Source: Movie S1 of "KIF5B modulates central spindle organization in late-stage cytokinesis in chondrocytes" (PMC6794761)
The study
The authors remove the motor protein KIF5B (kinesin-1 heavy chain) from mouse cartilage cells (chondrocytes), using Col2a1-Cre in mice and shRNA in the ATDC5 cell line, and examine the growth plate and cell division.

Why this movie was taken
It is the control recording, to be compared with a similar movie of a KIF5B-deficient chondrocyte. It follows a primary chondrocyte from a Kif5b fl/+ mouse (one floxed and one normal allele, no Cre). Cells were isolated from the femur and tibia growth plates of newborn mice and grown on a fibronectin-coated surface. This is transmitted-light imaging (the methods say bright field; the frames look like phase contrast), with no fluorescent marker, so grey levels report no particular molecule. Single panel, one frame every 5 min; the printed clock runs from 00:00 to 105:00, read as minutes:seconds. No scale bar is visible in the frames seen. The paper does not identify the bright white spot or the neighbouring cell.

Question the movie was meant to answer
How does a control chondrocyte behave during division, and with what timing and outcome?

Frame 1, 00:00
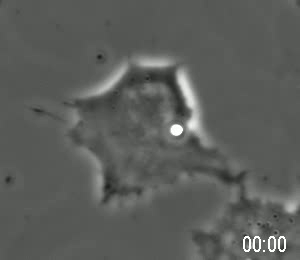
This is a growth-plate chondrocyte taken out of its cartilage matrix and attached to fibronectin, which it grips mainly through integrins linked to actin. Its microtubules serve as tracks for motors such as kinesin-1, whose KIF5B heavy chain carries cargo, generally toward the cell periphery. Without Cre, the floxed allele should still work, so this cell should have KIF5B and provide the normal baseline. In most adherent animal cells, division means loosening adhesions and rounding up, separating chromosomes on a microtubule spindle, pinching in two with an actomyosin ring, then respreading. The recording tests how faithfully and how fast a control chondrocyte does this.

For now the cell is spread and anchored, with no rounding or furrow. Its margin curves inward between pointed corners, as expected when a contractile cortex pulls between adhesion sites, and a tapered arm reaches the neighbouring cell, apparently touching it. A fine strand lying beyond the opposite edge may be a retraction fibre left as that edge withdrew, though one frame cannot show movement. The mottled area in the upper half probably includes the nucleus, but I cannot make out a clear envelope or condensed chromosomes. Interphase is therefore likely, and early prophase cannot be excluded. The round, highly refractile body could be a lipid droplet, a vacuole or attached debris.

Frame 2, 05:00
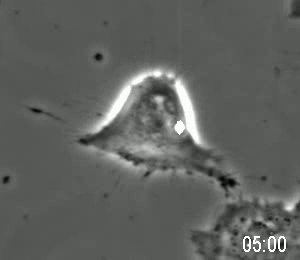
The chondrocyte is pulling in and thickening, probably the first step of mitotic rounding. Within five minutes it has lost its lower corner and drawn its side edge inward, while the margin on the opposite side has changed from scalloped to domed. The halo along that domed margin is much brighter, as expected of a taller cell, although sharper focus may add to it. Adhesions must have released selectively: one pointed corner and the arm toward the neighbour still hold. Faint streaks now lie where the side edge was, as retraction fibres would. The outlying strand has stayed put, but fixed debris would do the same, so its origin stays open.

In many cells entering mitosis, Cdk1 activity promotes adhesion disassembly while RhoA and myosin II stiffen the cortex. That probably applies here, but retraction of a migrating cell could look the same. The interior shows dark patches and a small ring-like body, but no definite condensed chromosomes, so prophase remains unproven.

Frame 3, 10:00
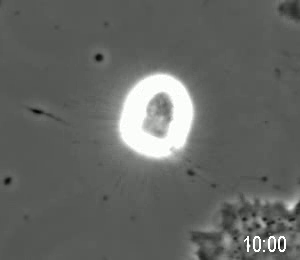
The chondrocyte has nearly completed rounding within five minutes, releasing the corner and the arm that still held at the last time point; only one side remains slightly flattened. Withdrawal from every side fits mitotic rounding much better than a migrating cell pulling in its rear. The neighbour stays spread, arguing against general detachment of the culture, and no blebbing suggests a dying cell.

In other cells, Ect2-driven RhoA activity builds a tense actomyosin cortex (PMC3763371) while rising osmotic pressure inflates the cell, making room for the spindle (PMC7423972). The same is probably happening here. Beads and fine strands remain along the path of the arm, with faint streaks radiating from the cell, so it probably stays tethered by retraction fibres. In other cells such tethers help orient the spindle and guide respreading.

The thick halo of this tall cell hides much of its interior, so the darker centre should not be read as the nucleus. Prometaphase is plausible, but chromosomes and spindle are unresolved.

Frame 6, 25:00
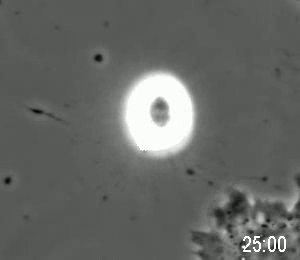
The chondrocyte is holding its rounded shape, probably while the spindle captures and aligns the chromosomes. It lost its remaining flattened side and became slightly more compact by 15:00, then changed little through 25:00. A quick rounding followed by a steady hold fits prometaphase or metaphase. In other cells, unattached kinetochores keep the spindle checkpoint active, restraining APC/C so that cyclin B and securin persist and anaphase waits. Without clear elongation or a furrow, the cell outline gives no sign that it has left that state.

Two darker patches with a paler band between them appear in the visible centre at 25:00; at 15:00 and 20:00 that area held no such pair. They could be a first hint of chromosomes moving apart, but the halo hides too much to call this a metaphase plate or separation.

The neighbour stays attached and pushes a dark, irregular lobe from its edge toward the rounded cell, probably an actin-driven protrusion. The beads along the former arm remain nearly in place, so some residue is still anchored to the substrate.

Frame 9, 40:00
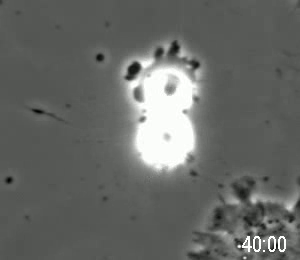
The chondrocyte has left its mitotic hold and is dividing in two. By 30:00 it had lengthened by about a fifth and its sides were slightly indented midway; the waist was clear by 35:00, and by 40:00 two rounded daughters of closely similar size meet at a sharp notch whose true depth is hidden by glare. Anaphase therefore probably began between 20:00 and 30:00, once the checkpoint released APC/C. The paired dark patches at 25:00 lay along the axis of this elongation, so separation may already have started then, but the halo still hides the chromosomes. In other animal cells, the central spindle and astral microtubules focus RhoA at the equator, where an actomyosin ring constricts. The same probably happens here. Abscission cannot be judged through the glare.

Small dark bulges at the flanks at 35:00 have become many by 40:00, mostly around the daughter farther from the neighbour, which also has a thin grey skirt. They may be blebs venting pressure at the relaxing polar cortex, or the first actin-driven lobes of respreading; the skirt favours some respreading. Arising during furrowing, they give little reason to suspect cell death.

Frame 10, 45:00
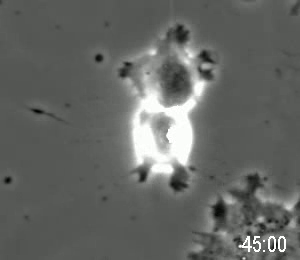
Both daughters are now respreading onto the fibronectin, and the one farther from the neighbour is clearly ahead. Within five minutes it has flattened enough to lose most of its halo and extend three broad arms with dark, ruffled tips. Its sister is still tall but has put out two dark lobes at its far end. This tips the reading of the earlier bulges toward respreading, although some may have begun as blebs.

The sister's lobes point away from the cleft, while the flatter daughter reaches toward its own pole and both flanks; no large protrusion grows into the cleft. In other cells, falling Cdk1 activity lets integrin adhesions re-form, and Rac and Arp2/3 drive actin protrusion away from the equator while RhoA keeps the equator contractile. The same probably happens here, and traction from the two ends could help pull the daughters apart.

The flatter daughter's dark oval may include its re-forming nucleus, but I see no envelope, and it could be thick cytoplasm. Glare still covers the junction, so a remaining intercellular bridge cannot be excluded.

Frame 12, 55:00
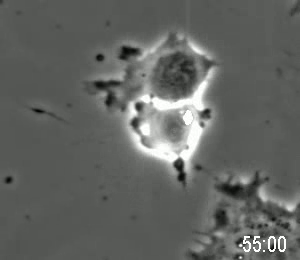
Both daughters keep respreading, now testing attachments on still more sides, including beside the cleft. The flatter daughter extends its arm on one flank by 50:00, then draws it back to a pointed corner by 55:00 while new dark lobes reach out on the opposite side. Its sister is catching up: its halo thins, its two polar lobes give way to one narrow one, and lobes appear along its flanks, one beside the cleft by 50:00. Probably Rac-driven protrusions persist where integrins grip and collapse elsewhere, though neither is visible here. The scattered lobes and close apposition weaken my suggestion that traction pulls the daughters apart.

At 50:00 a narrow grey link crosses the bright seam, possibly the intercellular bridge. It is gone from there at 55:00, but it could have shifted or be hidden, so abscission is unproven.

Each daughter has a rounded dark centre, consistent with a re-forming nucleus under thick cytoplasm. The refractile body lies in the slower daughter, perhaps inherited whole.

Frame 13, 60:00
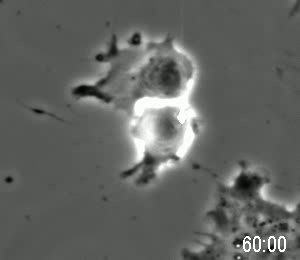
The faster daughter is now favouring one flank. Over these five minutes its scattered lobes there join into a broad, thin sheet tipped with dark ruffles, while the pointed corner on the opposite flank is lost and that edge becomes smooth and rounded. In other spreading cells, Rac and Arp2/3 push the front while RhoA and myosin II retract poorly anchored edges. A similar polarity may be emerging here, but five minutes cannot show whether it will last.

Its sister lags. It still has a thick halo and has lost most of its flank lobes, but has replaced its narrow polar lobe with a broader, forked protrusion, so exploration near that pole has resumed.

The faster daughter's dark disc now looks like a denser oval beside paler, granular material, so it may combine a re-forming nucleus with organelle-rich cytoplasm. The daughters remain pressed together, with no link visible through the glare, so abscission stays unresolved.

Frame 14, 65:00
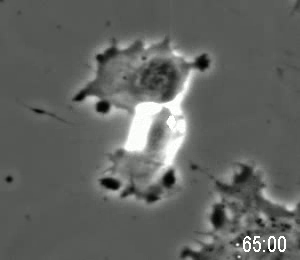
The slower daughter has now made its main spreading move. Within five minutes its forked polar protrusion has become a broad, thin sheet rimmed with dark ruffles, while its still-tall body has narrowed and stretched toward that sheet. Probably Rac and Arp2/3 drive the sheet outward, new integrin adhesions hold it, and myosin II pulls the body after it. The stretch points away from the sister, which revives the idea that traction helps separate the daughters. The cell body now tapers to a narrow end near the sister, where an intercellular bridge might persist, but glare hides any link, so abscission remains unproven.

The faster daughter puts out a stalked, dark-tipped protrusion from the edge that had just smoothed, so its bias toward one flank was brief. Its long arm has shortened, leaving a more compact sheet with small points. Its central disc is now flatter and mottled, consistent with a re-forming nucleus, though overlying organelles could look similar.

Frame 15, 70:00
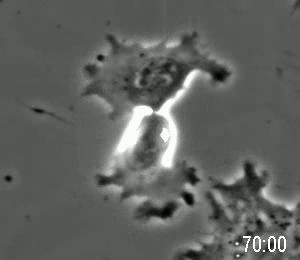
The two daughters are pulling into separate spread cells, joined in view only at a narrow point. The glare over the junction has thinned, and a small grey gap between the haloes now marks where their tapered ends meet. This is where a microtubule-filled intercellular bridge would be expected about 30 minutes after furrowing. In many cultured cells abscission takes an hour or more, so a persisting bridge is likely, but simple contact would look similar.

The slower daughter keeps advancing away from its sister. Its sheet is wider and carries a large new ruffle at the front, while its body flattens enough to show dark, granular contents. Adhesion and myosin-driven traction are probably drawing the body out.

The faster daughter's stalked protrusion has thickened into a broad arm, so it probably found a hold on the fibronectin. Its former disc has flattened into curved dark and pale structures, which could be nucleus, organelles or both; I cannot assign them.

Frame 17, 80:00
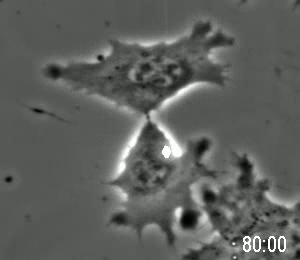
The daughters are now both flat cells, still apparently joined by a short, thin intercellular bridge. As the haloes thin, a fine dark thread becomes visible between their tapered ends at 80:00. This favours a bridge over broad contact, though I cannot resolve a midbody or tell whether the thread is continuous.

The slower daughter has broadened into a fan, and its body and the refractile body have shifted away from its sister, probably drawn by adhesion and myosin traction. Its front pushes out two dark-tipped arms by 75:00, then shortens and thins them by 80:00, while its flank closes on the neighbour. Contact may be restraining that edge, but ordinary protrusion turnover fits too; I cannot assign the dark round bulges between them to either cell.

The faster daughter drives one long arm outward opposite its branched end, stretching across the division axis.

Each daughter now shows one mottled, rounded region with dark spots, probably a re-formed nucleus with nucleoli, although surrounding organelles may contribute. This suggests balanced division without proving equal chromosome segregation.

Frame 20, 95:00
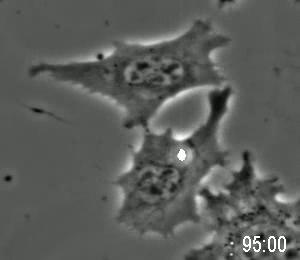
The daughters are settling into interphase-like flat cells while still apparently linked by a bridge about an hour after furrowing. Both nuclei are now more sharply outlined, with dark bodies that are probably nucleoli, strengthening the case that each daughter rebuilt one nucleus.

The slower daughter has redirected its spreading. Its polar arms withdraw into a low, scalloped edge, while the bulge near the neighbour, now clearly its own, broadens into a ruffled sheet by 85:00, narrows into an arm by 90:00 and reaches its sister's branched end by 95:00, apparently touching it. Rac-driven protrusion has probably shifted there. Its tapered end also widens beside the bridge, so steady traction away from the sister no longer fits.

The faster daughter's long arm loses its thick, dark tip by 85:00, leaving a blunt end with one fine process probing ahead; the arm then thickens and advances into that ground by 95:00. A small lobe beside the bridge appears, fades and returns. A short beaded link persists, but crowding by these lobes hides whether it is continuous, so abscission remains unproven.

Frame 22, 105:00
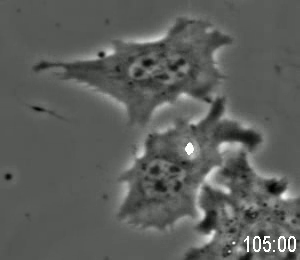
The daughters have probably severed their bridge, about 60–70 minutes after the furrow was clear. By 100:00 no link spans them and the faster daughter's lobes beside it have withdrawn, leaving a blunt end; by 105:00 a clearer gap lies there. A dark bead stays on the slower daughter's margin where the link had been, perhaps the midbody left on one side of a cut, as in other cells (PMC7994562), though it could be a granule. A thread too thin to resolve could remain: in HeLa cells, bridge microtubules are cut on average about 90 minutes after furrowing and the membrane later (PMC10908825). ESCRT-III, which cuts the membrane in other cells, is unseen here.

The daughters still meet or nearly meet elsewhere. The slower one's arm narrows by 100:00, then shortens and thickens, while its sister sends a small dark protrusion toward the tip. A broad arm, apparently from the slower daughter, extends past the neighbour by 105:00, so actin protrusion has probably shifted again. The faster daughter fills in its branched end as a sheet.

Each daughter keeps one outlined nuclear region with probable nucleoli; the faster one's is longer and narrower. This control therefore rounded, furrowed and produced two well-spread, apparently mononucleate cells, though equal chromosome segregation and KIF5B's contribution cannot be judged from this movie alone.

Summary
A cultured chondrocyte divides by loosening its grip on fibronectin, segregating its chromosomes while rounded, constricting its equator and rebuilding adhesions in two daughters. This cell began retracting by 05:00, was nearly round by 10:00 and compact by 15:00. It held that shape to 25:00, probably while kinetochores attached and the spindle checkpoint restrained APC/C. It lengthened by 30:00, showed a clear waist by 35:00 and a sharp notch between equal-sized daughters by 40:00, probably cut by an actomyosin ring. Both daughters were respreading by 45:00. One led; the other made its main advance at 60:00–65:00. Lobes extended and withdrew repeatedly, probably as Rac-driven protrusions tested integrin adhesion. A thin link, probably the intercellular bridge, was apparent from about 80:00 to 95:00; by 100:00 none spanned the daughters, and a dark bead, perhaps the midbody, stayed on the slower daughter's margin. Both daughters ended flat, with nuclei containing probable nucleoli.

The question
The movie answers this partly. For this one control cell, the visible timing is clear: rounding takes about 10–15 minutes (00:00–15:00), and the furrow is clear about 20 minutes later (35:00). Two daughters respread from 45:00 and are well spread and apparently separated by 105:00. Completion of abscission is likely, but not proven: loss of the link 60–65 minutes after furrowing is early beside HeLa cells, whose bridge microtubules are cut on average at about 90 minutes (PMC10908825), and the paper's control ATDC5 cell keeps a tubulin-filled bridge for about two hours on its clock. The halo hides the chromosomes, so metaphase, anaphase onset (probably 20:00–30:00) and equal segregation are inferred or unknown. The companion KIF5B-deficient chondrocyte also furrows, by 30:00 on its own clock, but its daughters respread slowly, stay narrowly joined past 115:00, and their junction widens at about 125:00–135:00 until they form one mass. The visible difference is therefore late, after furrowing, but one cell each cannot establish the normal range or KIF5B's role.

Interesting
First, the daughters respread asynchronously (45:00–65:00). Unequal adhesion or cortical tension at division could cause this, or the neighbour could delay the nearer daughter. The lag is clear; its cause is a guess. Isolated cells on uniform fibronectin patterns, imaged with paxillin and myosin II reporters, would separate these causes.

Second, the slower daughter sends an arm to its sister by 95:00, as the original bridge is being lost. In living mouse growth plates, daughter chondrocytes adhere to each other after cytokinesis and pivot along that contact (PMC10444880), so this arm might be a flat-culture version of the same behaviour, perhaps through cadherins. Apparent contact is fairly certain, but adhesion and preference for a sister are not. N-cadherin imaging and blocking, with unrelated neighbours as controls, would test this.

Third, each nucleus shows several dark bodies at 105:00, and the faster daughter's is about 1.4 times as long but narrower, almost two-lobed, with a similar outlined area. Stretching of that elongated cell could explain this, but so could uneven nuclear reassembly. My confidence in a real defect is low. H2B and lamin reporters, with fibrillarin staining, would resolve it.

